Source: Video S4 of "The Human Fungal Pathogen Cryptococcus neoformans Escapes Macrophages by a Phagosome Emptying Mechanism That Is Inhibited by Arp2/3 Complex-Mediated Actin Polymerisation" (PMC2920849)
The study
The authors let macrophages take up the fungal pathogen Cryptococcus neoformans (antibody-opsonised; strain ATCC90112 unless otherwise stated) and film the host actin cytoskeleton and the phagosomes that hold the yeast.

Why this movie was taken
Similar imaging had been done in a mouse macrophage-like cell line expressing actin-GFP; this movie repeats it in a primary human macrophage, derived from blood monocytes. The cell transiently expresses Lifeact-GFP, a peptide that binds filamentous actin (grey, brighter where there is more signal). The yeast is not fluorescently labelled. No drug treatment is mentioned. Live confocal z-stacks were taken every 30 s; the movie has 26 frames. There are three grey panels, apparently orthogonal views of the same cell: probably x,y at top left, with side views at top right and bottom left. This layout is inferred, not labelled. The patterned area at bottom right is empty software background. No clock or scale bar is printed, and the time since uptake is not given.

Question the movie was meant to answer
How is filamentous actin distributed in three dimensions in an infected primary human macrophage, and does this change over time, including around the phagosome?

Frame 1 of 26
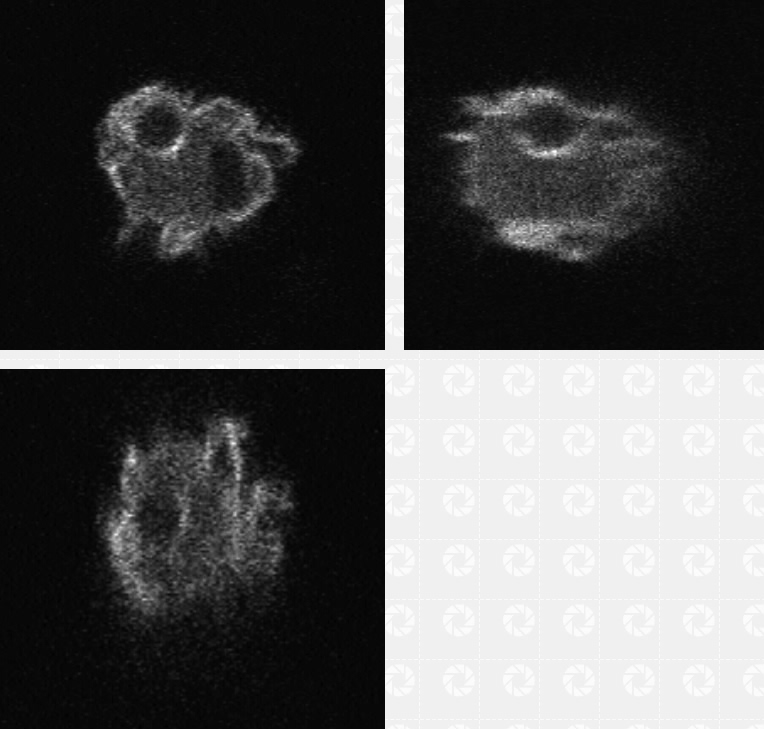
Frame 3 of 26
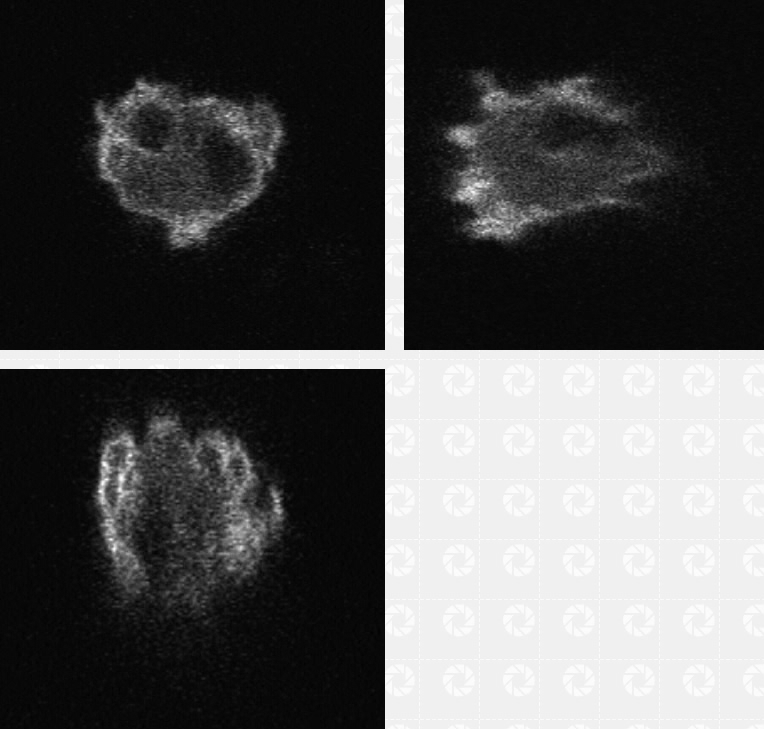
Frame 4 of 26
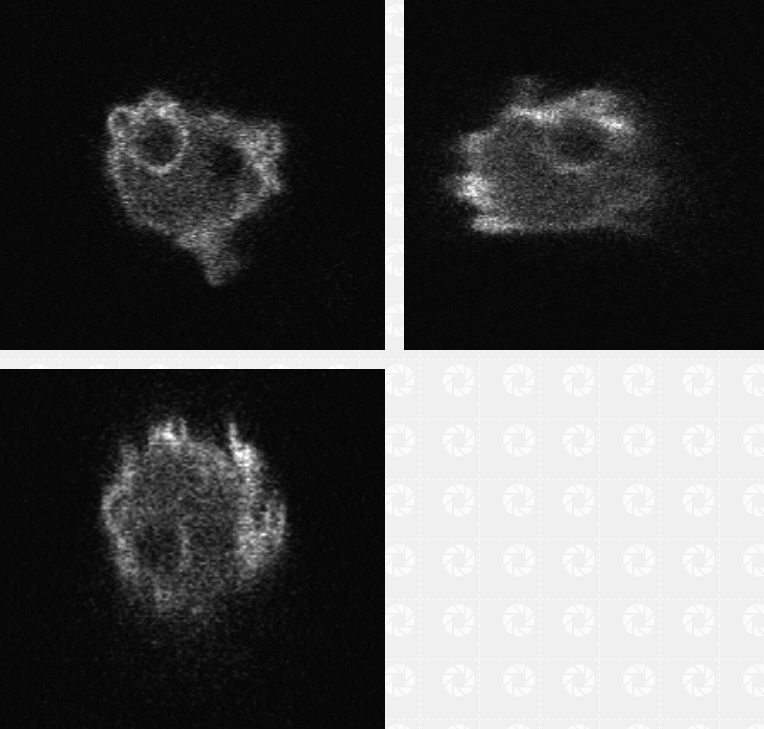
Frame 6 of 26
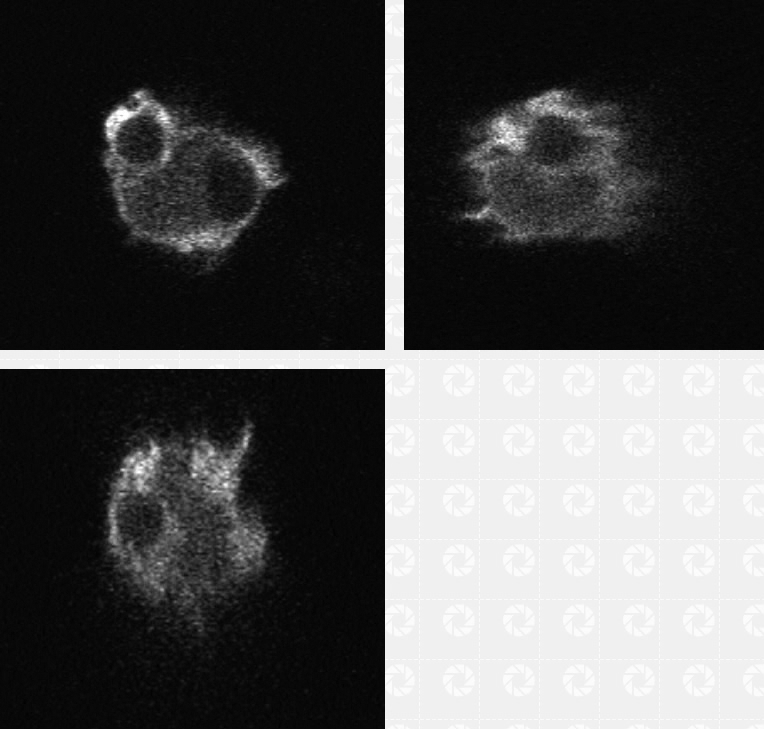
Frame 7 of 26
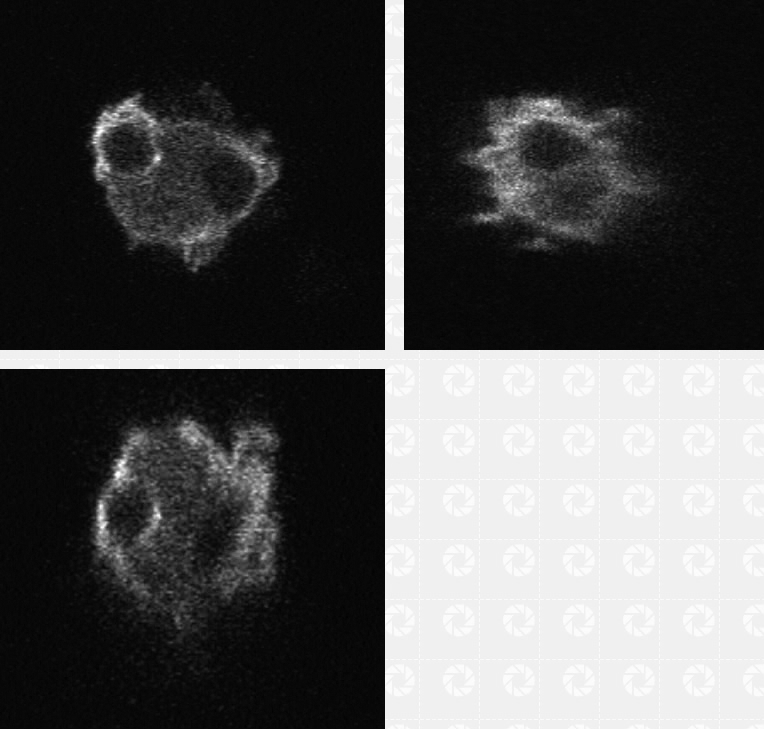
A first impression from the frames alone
The same phagosome gains and loses its F-actin coat repeatedly, each change within about 30-60 s. Seen: a partial arc (frame 1) fades by frame 3. Strong coats appear around frames 4-8, 12-15 and 20-21, separated by weak or bare states (frames 11, 18, 24), and a thin ring returns in frame 26. The lumen persists throughout. Known: uptake actin is normally shed once after closure, so several rounds on one compartment are unexpected. Inference: nucleation (probably Arp2/3) restarts transiently on a mature phagosome, perhaps in response to membrane damage, stretch or phosphoinositide change. The background does not explain what triggers each round.

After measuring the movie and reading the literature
Actin coat repeatedly flashes around swallowed fungus
In one human immune cell, an actin coat brightened and faded three times in about 12 minutes around one swallowed yeast, which is the "actin flash" behaviour that the source paper itself reports.

What cannot be tested comes first. The file holds three slices and one actin probe, so neither whole-surface coverage nor the cause of any flash can be shown, and everything below concerns one phagosome in one cell.

The first reader saw the main event correctly. A dark round compartment, marked by arrow as the phagosome in the paper's Fig 1F, stays visible while the actin around it comes and goes. On the side facing the cell interior, away from the bright cortex, the rim relative to cytoplasm rises from 1.77 to 3.09 (frames 3-5), falls to 1.43 (frame 11), rises to 2.40 one frame later and 2.66 at frame 15, falls to 1.35 (frame 17), and peaks at 2.13 (frame 21) before reaching 1.03 (frame 24). Plain cytoplasm gives 0.85-1.46.

I repeated the measurement in all three panels with jittered centres. The rises at frames 3-4 and 11-12 appear in 3 of 3 panels; the rise at frames 20-21 in 2 of 3, the third having risen one frame earlier. The fall at frames 21-22 appears in 3 of 3. Against a simple on-off reading, the gaps are incomplete: one side view stays at 2.0 in frame 11, and the other at 2.2-2.5 through frames 17-19. Only frames 23-26 are low everywhere, and the returning ring at frame 26 does not exceed controls. Patches or waves moving round the yeast probably contribute. The display rescaling at frame 16 cannot create these within-frame ratios.

Of three other movies opened, two show a clear transient ring. The third shows a bright disc as dextran is lost. None shows several rounds on one phagosome.

The finding is nevertheless the paper's own headline. Its abstract, Fig 1, and Figs S1 and S4 report repeated actin assembly on single phagosomes, and Fig 1F prints the first round of this very cell. The reader's proposed mechanism largely matches the authors': Arp2/3-WASP, a LAMP1-positive flashing phagosome, and flashes only after dextran loss. None of these was measured in this cell, so the interpretation is partly supported; stretch and phosphoinositides are untested, and the trigger of each round remains open in the paper.

What remains is the close spacing of rounds, about 5 and 3 minutes, in one probably selected cell. That carries little weight.

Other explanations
1) Slice moving past a fixed, incomplete cage: about 5% as whole cause. For: the yeast moves, f18-19 lumens are small, the paper calls the cage incomplete. Against: f11-12 changes in 3 of 3 panels at a similar lumen radius (28 and 26 px), f23-25 low in 3 of 3. The full stacks needed to exclude it are not available.
2) Actin patches or waves moving round the phagosome, with incomplete loss between rounds: about 50% as contributor, chiefly between B and C. For: yz stays high at f17-19 and zx at f11, patchy f13-15, and the paper describes waves or ruffles. Against as sole cause: low in 3 of 3 at f23-25.
3) Cortical actin next to the phagosome: explains the bright outer side in f6-10 and may raise side-view values in gaps; under 5% as whole cause, since the cytoplasm-facing arc changes.
4) Scaling or bleaching: under 2%; ratios are within frame, although the declining maxima are not explained.
5) Single uptake-actin shedding: under 3%; it gives one fall, not three rises.
6) Stretch or phosphoinositide trigger: cannot be tested here.

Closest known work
PMC2920849 (source, opened): nearest; same finding and same cell. Left as new: only the timing of rounds B and C in this clip, on 1 phagosome. It cites Yam and Theriot (Listeria) and Liebl and Griffiths (latex beads) as earlier actin flashing; I did not open those. PMC5900056 (passages opened): Cryptococcus in Dictyostelium, cites actin as suppressing expulsion; no flash series in the passages read. PMC10581180 (passages opened): Arp2-dependent actin rings and membrane repair on Candida hyphal phagosomes; no repeated flashing in the passages read. PMC7744523 and PMC8053999: openings only.

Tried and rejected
First circle fit: wrong circles in f13, f18, f22, replaced by the inward-arc measure. Slice position: tested with side panels and lumen radius and repeated with jittered centres; rejected as sole cause, but the repeat showed that the B-C gap is not bare in yz, so my earlier wording was too strong. S2 ring: about 1.5-1.9 in most early frames (1.05 at f1; 0.63 and 0.99 at f10-11, where centring slipped), 1.9-3.1 in f15-25, then a fall; late frames are unreliable because the lumen reached the search limit. S9: a disc, not a clear ring, so no longer counted. Nine literature searches (34 among them) gave nothing that changes the verdict: correction, seven searches are those listed.

